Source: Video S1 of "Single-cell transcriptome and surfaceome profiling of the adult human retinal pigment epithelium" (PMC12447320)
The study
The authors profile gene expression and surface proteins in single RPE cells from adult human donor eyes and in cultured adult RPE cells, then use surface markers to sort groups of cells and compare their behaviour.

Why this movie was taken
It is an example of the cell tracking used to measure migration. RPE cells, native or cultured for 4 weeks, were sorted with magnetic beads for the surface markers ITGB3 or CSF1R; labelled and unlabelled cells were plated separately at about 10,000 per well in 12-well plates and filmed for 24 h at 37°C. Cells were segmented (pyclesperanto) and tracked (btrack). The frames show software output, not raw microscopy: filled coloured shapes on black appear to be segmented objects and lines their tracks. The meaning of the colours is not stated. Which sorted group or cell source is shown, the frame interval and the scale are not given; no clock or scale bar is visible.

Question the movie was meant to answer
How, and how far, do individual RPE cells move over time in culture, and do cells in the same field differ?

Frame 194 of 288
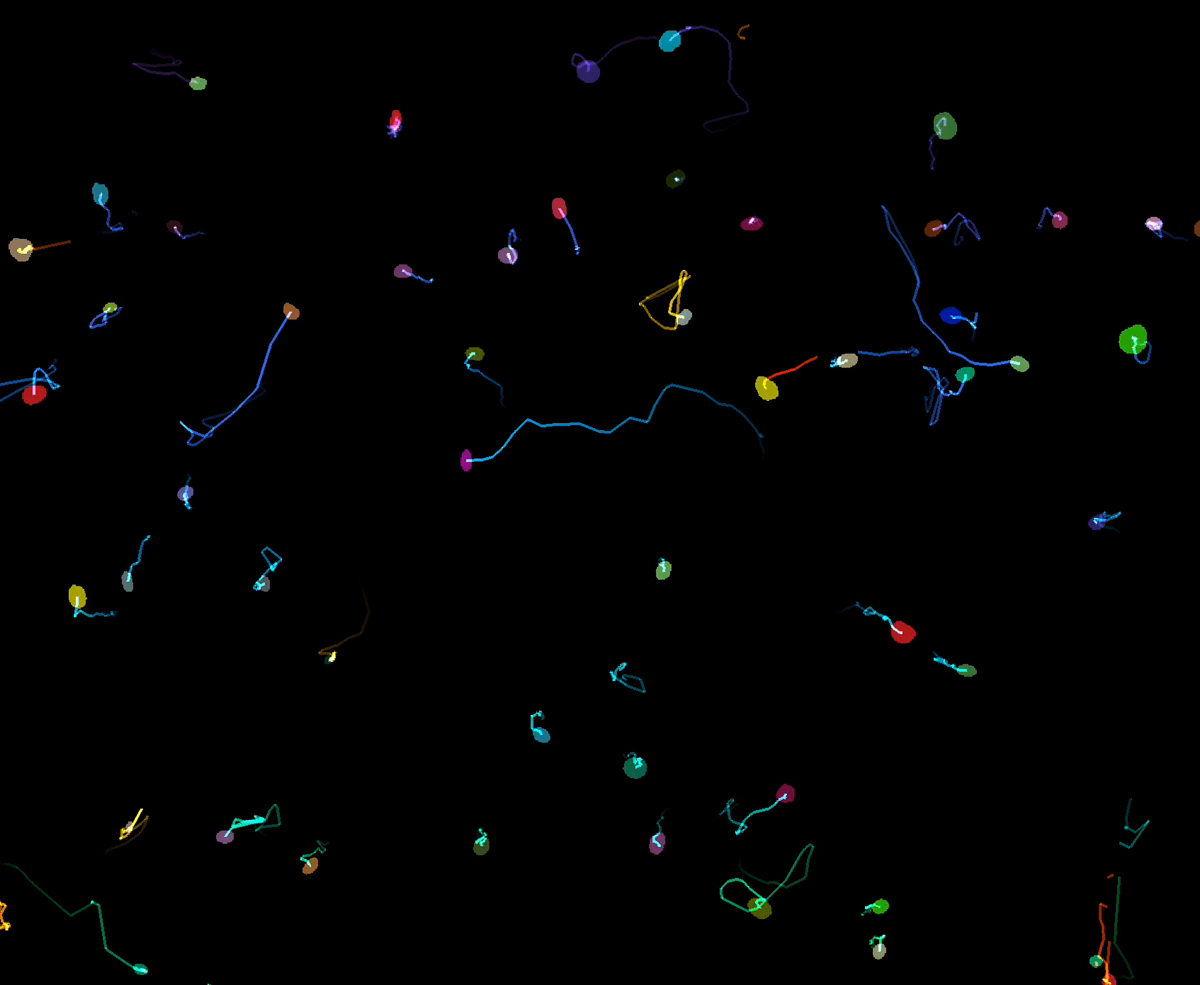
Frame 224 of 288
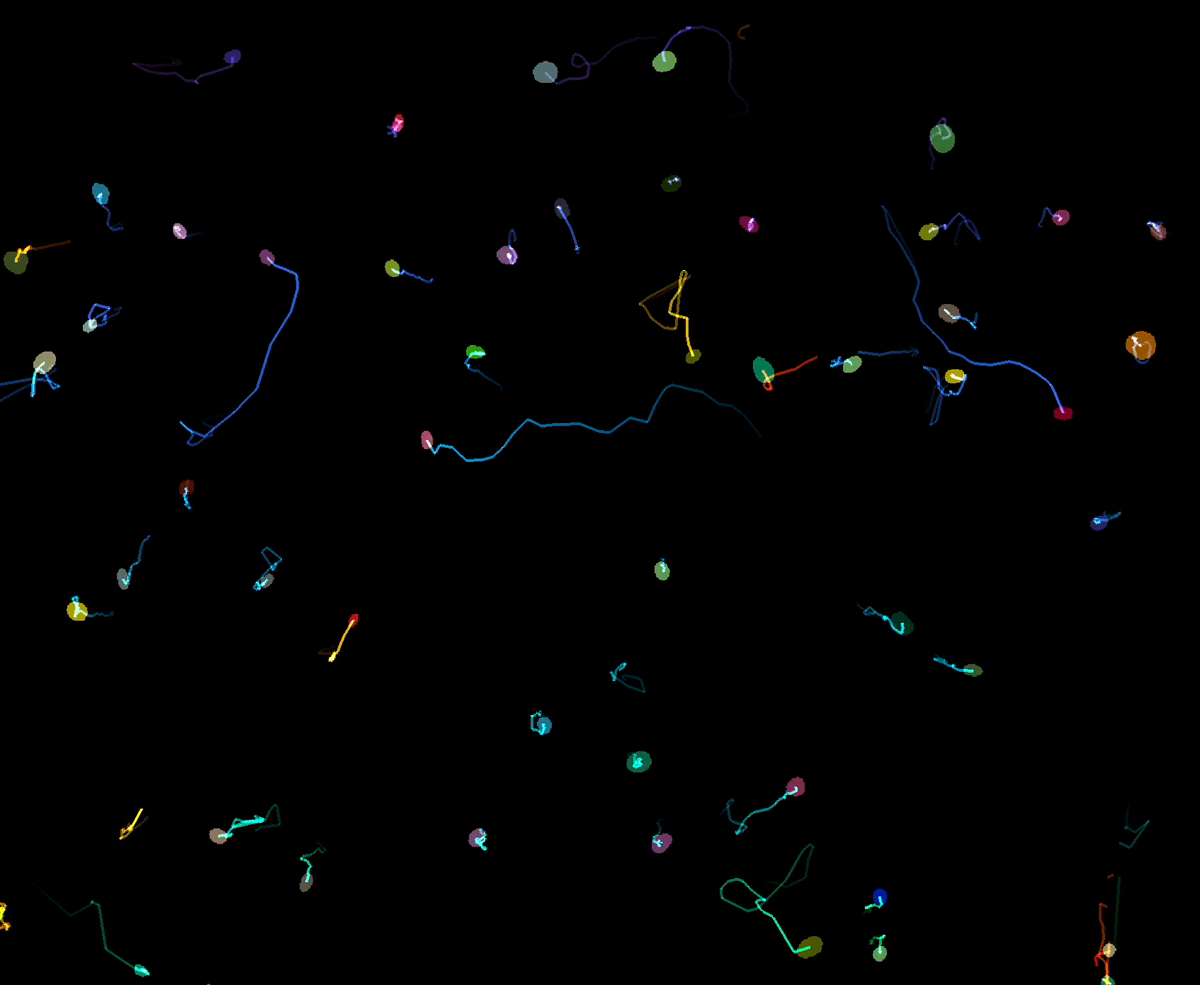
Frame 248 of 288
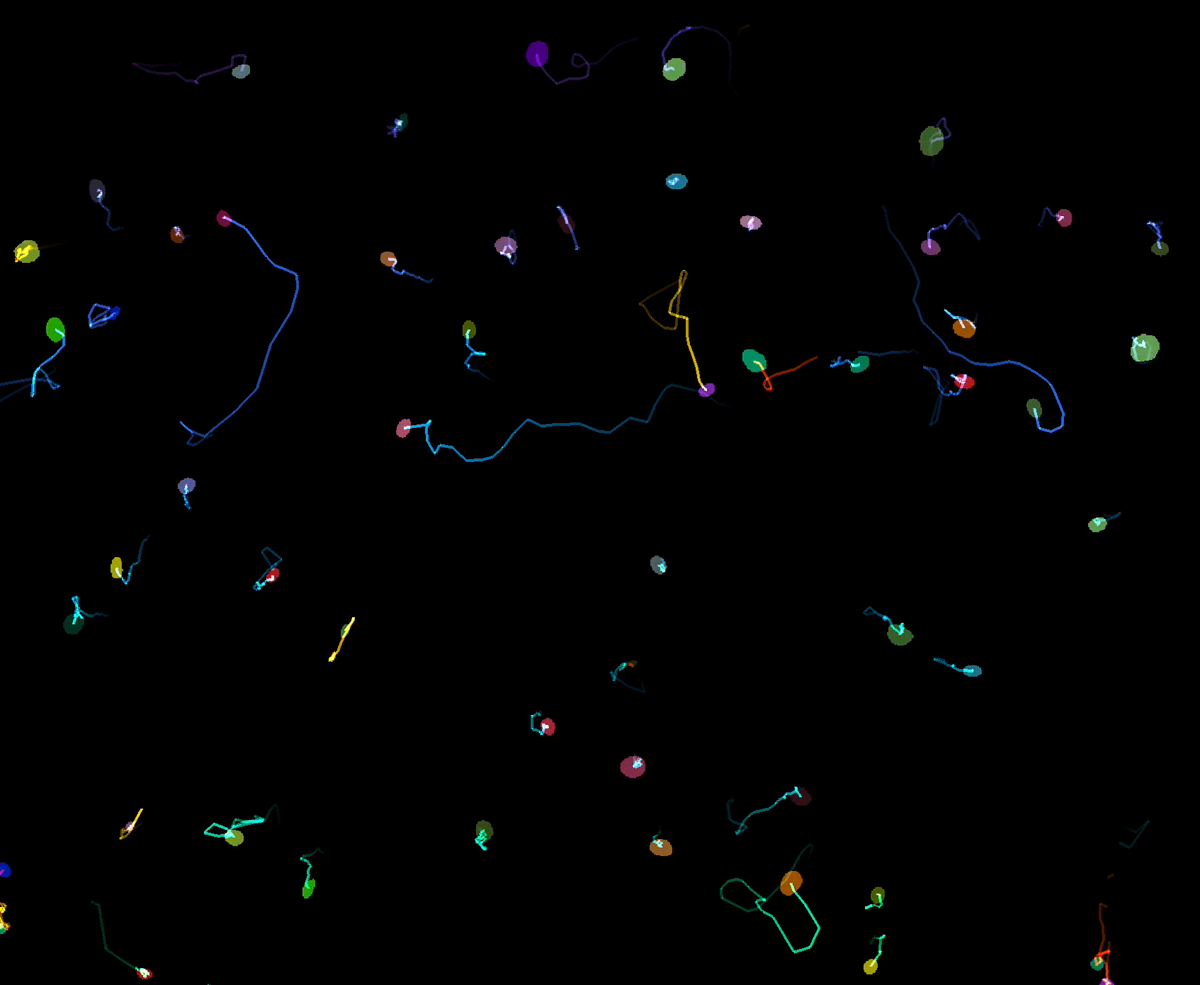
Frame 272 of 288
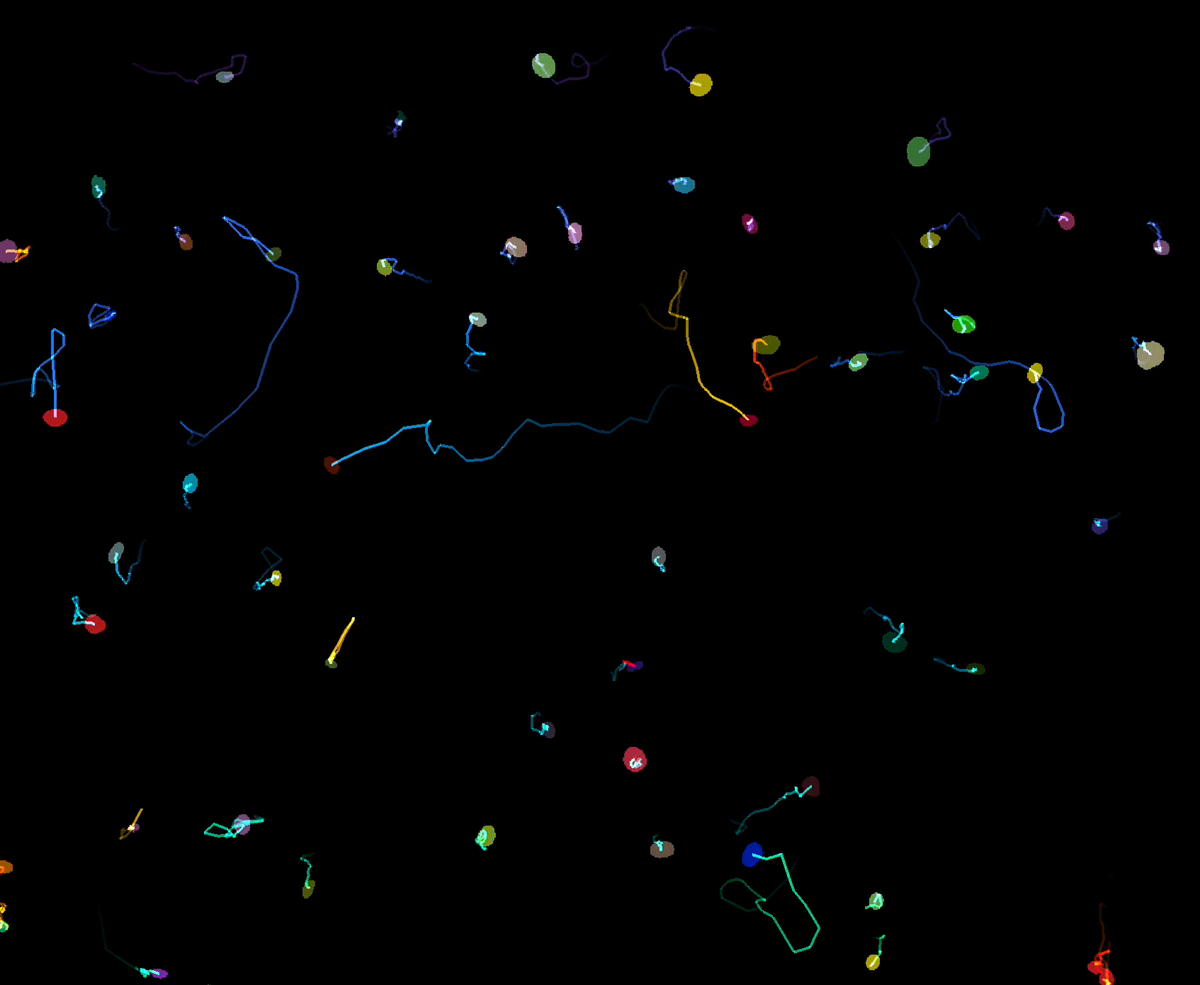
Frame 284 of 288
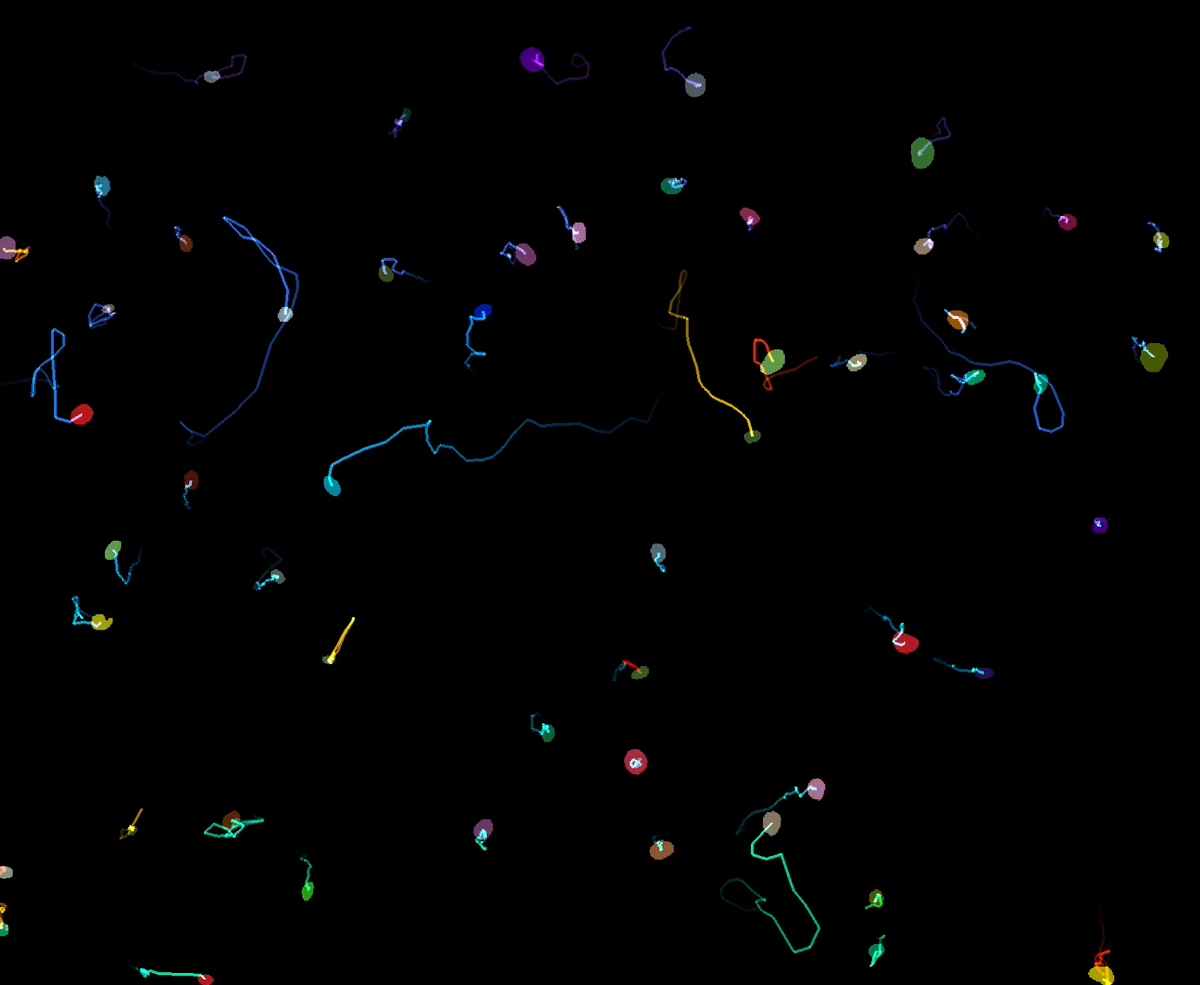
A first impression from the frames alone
One cell follows another cell's old route backward, including its bend, about half a day later. Seen: after reaching the route, the cell's positions overlie the central cell's path from about frames 74-98, in reverse order. It turns downward where that path bends, with no tracked neighbour near. The central cell was far to the left by then. Established knowledge: MDCK cells leave fibronectin and laminin footprints that steer later movement (PMC8257581). Inference: a persistent trail usable by a different cell would be a form of indirect communication. A groove in the dish would look the same, and this is one event.

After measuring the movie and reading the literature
One cell retraces another's old path backward
In one movie of human retinal pigment cells, one wandering cell met the old route of a different cell and retraced about 60-70 pixels of it (about four cell-marker widths) in reverse, probably 13-19 hours later; it is a single event, and a trail, a scratch in the dish and chance cannot be told apart.

The tests that would settle the cause, raw images of the dish and a stain for deposited matrix, cannot be run here. What can be measured is geometry, and it rests on one event.

Most cells in this field hardly move, but a few roam. The central cell climbed from the lower right, paused at a bend and swept left. Much later a second roamer, which had been looping above, came down onto that abandoned route, turned along it and travelled it the opposite way.

The overlap is real. The movie holds 48 distinct time points, so the retrace is seven to eight positions, probably half an hour apart. The follower lies 0.1-6.5 px from the old route, mean 1.9, with objects about 15-18 px wide; the delay is 26-37 steps, about 13-19 h if the movie spans 24 h. Drawn tails agree. The two cells were never closer than 90 px at the same moment, and apparent drift of 0-5 px loosens but does not abolish the match. The copied bend is only partly right: the follower turned early and was drifting off when filming ended.

Is it luck? It is the longest delayed overlap of any pair, more than twice the runner-up. Scrambled tracks matched it in 0.3-1.6% of simulations. When real excursions were given the follower's own heading at contact, 1 of 104 stayed within 5-6 px and 3 within 10. That favours guidance, but the event was picked afterwards. The fair comparison is tiny: of about two encounters between a roaming cell and another's long, vacated route, one followed and one went past with 16 px of overlap. A looser count is 1 of 8.

What could guide it? Other cells are known to leave readable trails: MDCK and Caco-2 footprints, weaker in RPE1, fibroblast tubules, and exosome or hyaluronan trails of tumour cells. I put a trail at about 38%, chance about 37%, and a scratch or streak used by both cells about 20%. No deposit was seen.

The source paper uses the movie to illustrate migration distance and does not discuss path following; Figure 5C shows what looks like another field with crossing tracks. What would be new is only the setting: one donor RPE cell reading another's single route backward on an open dish. Many wells with raw images and matrix stain registered to tracks would decide it.

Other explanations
1. Chance: about 37%. For: single post hoc event; the other fair encounter failed; per-contact chance is 1-5% depending on tolerance, and the simulations do not correct for the many patterns a reader could have picked. Against: longest of all pairs by more than twofold; 0.3-1.6% in simulation.

2. Scratch, groove, fibre or coating streak used by both cells: about 20%. For: explains a reversed overlap with no message from the first cell; invisible in segmented frames. Against: curved, kinked route, and no third cell seen using it, but few roaming cells came near.

3. Tracking or display artefact: under 5%. Against: follower and central cell are each tracked in all 48 steps and never come closer than 90 px at the same time; drawn tails agree; drift does not abolish the overlap.

4. Contact with or attraction to a present cell: low. Nearest tracked object 55-77 px; unsegmented cells or long protrusions cannot be excluded.

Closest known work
Nearest: PMC8257581 (opened). MDCK, Caco-2 and, more weakly, RPE1 cells leave long-lived footprints; a second batch of cells moves further on conditioned substrate. Same: deposited memory readable by different cells. Different: mostly patterned lines and fully conditioned surfaces; RPE1 line. Left as new: one adult donor RPE cell retracing another's single route in reverse on an open dish, if it is guidance at all.

PMC10431708 (opened): cancer cells follow fibroblast tubular tracks, described as intercellular communication; tracks imaged; other cell types.

PMC7190671 (opened): HT1080 cells move along exosome trails, median pathfinding index 1 in 2D and 3D; trail seen directly; tumour line.

PMC9091308 (opened): MCF10CA follower cells use hyaluronan-coated vesicle trails; breast lines.

PMC11352285 (only the search listing seen): migrasomes in RPE cells; no path following in the text seen.

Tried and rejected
Against my reading: the non-following encounter, imperfect bend and late divergence, drift uncertainty, loose-tolerance chance of 4-5%.

The 1-of-8 count was too crude: track pieces 57/50 share no time step and look like one cell, 56/19 and 52 occupy one spot and look like pieces of one cell, two contacts had the other cell still 17 px away, and one route was only 9 px long. 

First linking took drawn tails for cells; static small detections were removed and tracks relinked; some fragments remain. First null allowed near-zero rotations, which leave the real event in place, and was replaced. Artefact by identity swap rejected. Repeated frames: about 6 per time point. Not done: a null for self-retracing; raw images and scratches cannot be inspected.

